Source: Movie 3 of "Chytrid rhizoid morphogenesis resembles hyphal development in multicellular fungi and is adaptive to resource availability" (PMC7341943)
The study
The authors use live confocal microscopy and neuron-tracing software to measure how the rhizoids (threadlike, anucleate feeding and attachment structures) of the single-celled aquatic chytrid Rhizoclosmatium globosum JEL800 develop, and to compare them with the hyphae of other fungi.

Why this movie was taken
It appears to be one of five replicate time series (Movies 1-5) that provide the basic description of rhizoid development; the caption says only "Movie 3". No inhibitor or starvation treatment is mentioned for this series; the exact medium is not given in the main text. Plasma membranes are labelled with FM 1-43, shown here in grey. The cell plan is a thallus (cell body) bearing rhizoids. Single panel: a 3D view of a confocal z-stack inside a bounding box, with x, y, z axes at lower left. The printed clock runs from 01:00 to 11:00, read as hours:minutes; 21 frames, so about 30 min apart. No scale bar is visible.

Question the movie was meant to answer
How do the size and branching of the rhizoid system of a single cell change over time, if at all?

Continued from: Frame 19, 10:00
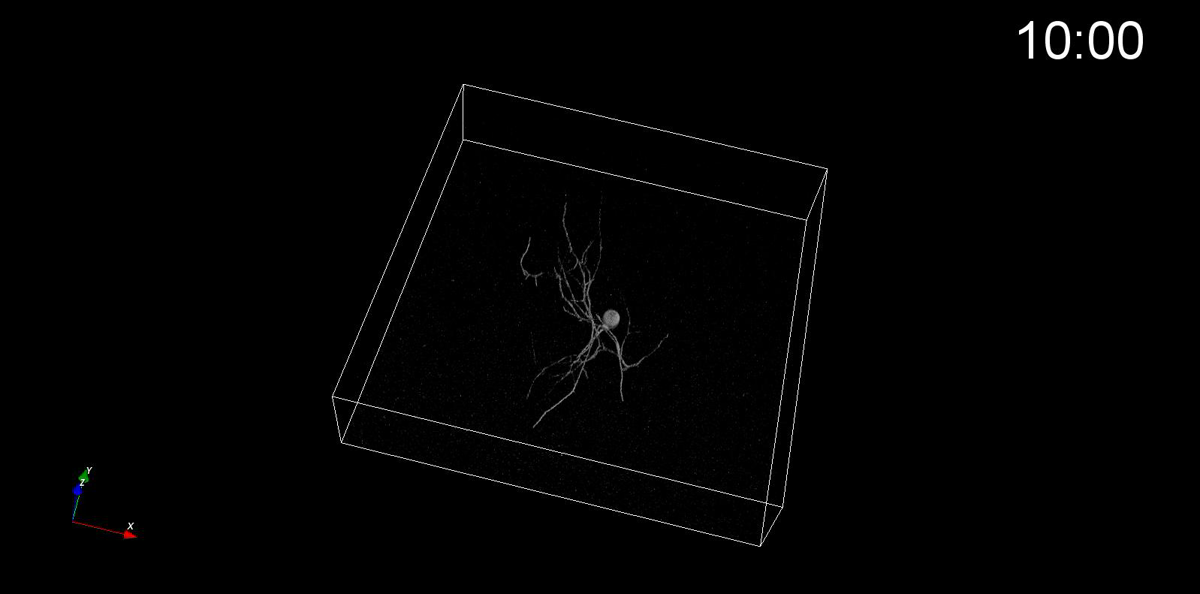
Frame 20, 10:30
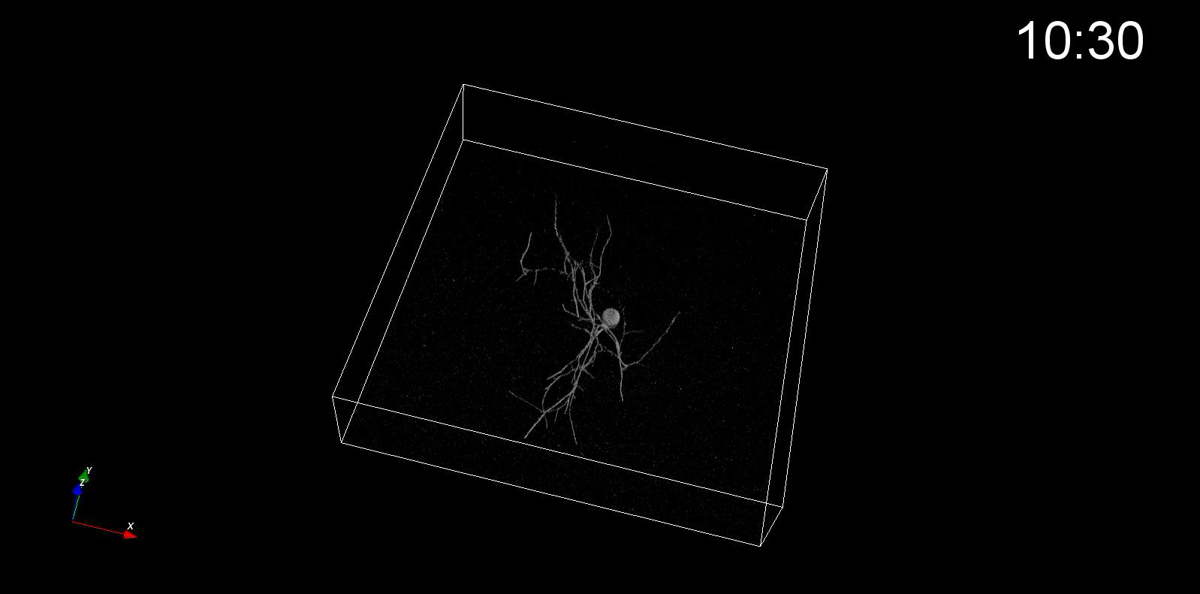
The cell keeps several distant tips growing, while much of the denser-looking tangle probably comes from slack rhizoids swinging. The kinked rhizoid gains about 0.7 of a thallus diameter beyond its unmoved kink, slightly faster than over the previous hour. The branch beside the stalled far arm lengthens by roughly one thallus diameter as it straightens and lifts; some of that may be tilt, but the arm itself stays put, so supply or activity still seems to be set branch by branch.

A beaded thread now links the curved, seemingly detached piece to the rhizoids opposite, supporting the idea that it is a branch whose connecting stretch was dim. One of its spurs also looks longer.

Bowed threads beside the kinked rhizoid swing in across it, so the extra fine tips there are partly old threads in new positions. One thin thread now reaches past the kink nearly as far as the leading tip; it was not distinct at 10:00, so it may have grown or swung into view. The thin thread passing behind the thallus shows a clearer lateral branch. The thallus also enlarges, by about 7% in diameter in half an hour, so body and rhizoids are expanding together.

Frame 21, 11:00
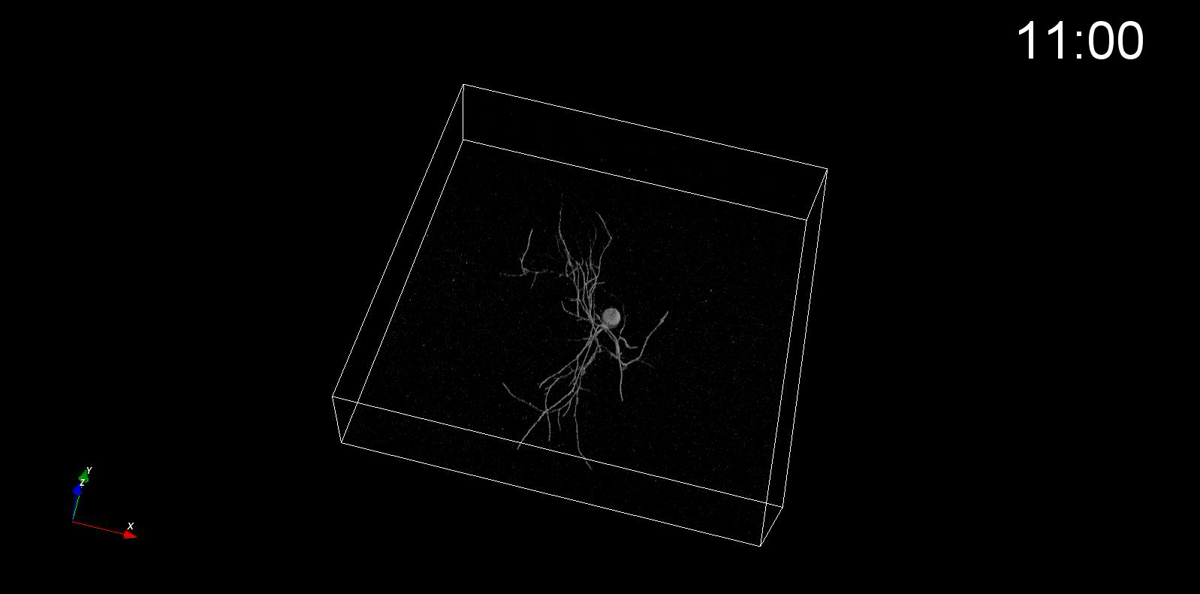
The cell ends the movie still extending many tips at once, most clearly in the group around the kinked rhizoid. That rhizoid gains roughly two-thirds of a thallus diameter beyond its fixed kink, and a thin neighbour gains about one, so tips several branches from the cell body probably still receive membrane and wall material. Two side branches nearby also lengthen. Opposite, one upright rhizoid extends past its sharp bend, and the far curved branch reaches outward with a longer, beaded spur.

The branch beside the stalled arm swings inward and appears shorter, so part of its gain at 10:30 was probably tilt. Its end is thickened, which could be an early fork or an overlapping stub. The stalled arm is still unmoved.

Over ten hours, one cell has turned about four tips into a dense, wide rhizoid system from a shared base, by forking and probable lateral branching. Over the same period its thallus has nearly doubled in diameter, or grown more than sixfold in volume if it is spherical, most of it since 04:00.

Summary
A single chytrid cell builds a branching feeding and anchoring system from its thallus, which presumably supplies the membrane and wall material that anucleate rhizoids need. At 01:00 the cell is already polarised, with about four short rhizoid tips. Until 03:00 it mostly lengthens three of these and starts a side branch at the bend of one. By 04:00 the far rhizoid has clearly forked at its tip, and more probable lateral branches follow. From 06:30 young side branches near the thallus account for much of the growth, and some soon branch again. Between 07:00 and 11:00 the kinked rhizoid advances beyond a fixed bend, and the system becomes wide and dense around one shared base. Individual branches grow, pause or stop independently, while slack ones swing.

The thallus keeps its size until about 03:30, then enlarges through most of the remaining hours until its diameter has nearly doubled, more than sixfold in volume if it is spherical. The cell body therefore grows alongside its rhizoids.

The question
The movie answers it partly. The direction is clear: both total rhizoid length and tip number rise greatly in this cell. About four tips at 01:00 become roughly seven or eight by 04:00, about a dozen by 06:30 and probably more than twenty by 11:00. The farthest visible tip ends about five times as far from the thallus as at the start, and the detectable length in projection rises about twentyfold. Forking is best seen between 03:00 and 04:00, and the added side branches at 06:30, 09:00 and 11:00.

The rates are not answered. My counts are estimates, because overlap, swinging and faint signal hide or mimic branches, and there is no visible scale bar. Whether length per tip stays constant needs 3D tracing, and one cell cannot show how typical this is.

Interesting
1. Some tips stop early and stay stopped. One of the first short rhizoids gains no clear length and still ends beside the thallus as a stub, the bent rhizoid's tip stalls after 02:00, and one arm of the far fork stops at about 06:30, while neighbouring branches grow. They may have lost their growth machinery or met an obstacle. I am fairly confident of the arrests, less so of the stub's identity while it was overlapped, and not of the cause. Labelling actin or tip vesicles, or ablating the growing neighbour, would test whether tips compete.

2. The thallus begins to enlarge only after rhizoids have spread. Early investment in foraging may later fund the cell body. The enlargement is clear, and the thallus signal does not brighten, so stronger staining is an unlikely explanation; the causal link is a guess. Measuring thallus volume against rhizoid length, with some rhizoids cut by laser, would test it.

3. The kinked rhizoid keeps its bend in place as the part beyond it extends, while other long threads swing. This suggests tip growth with local anchoring. I am fairly confident of tip growth, less so of anchoring. Pulse-labelling new wall would locate growth, and gentle flow with adhesion imaging would test attachment.

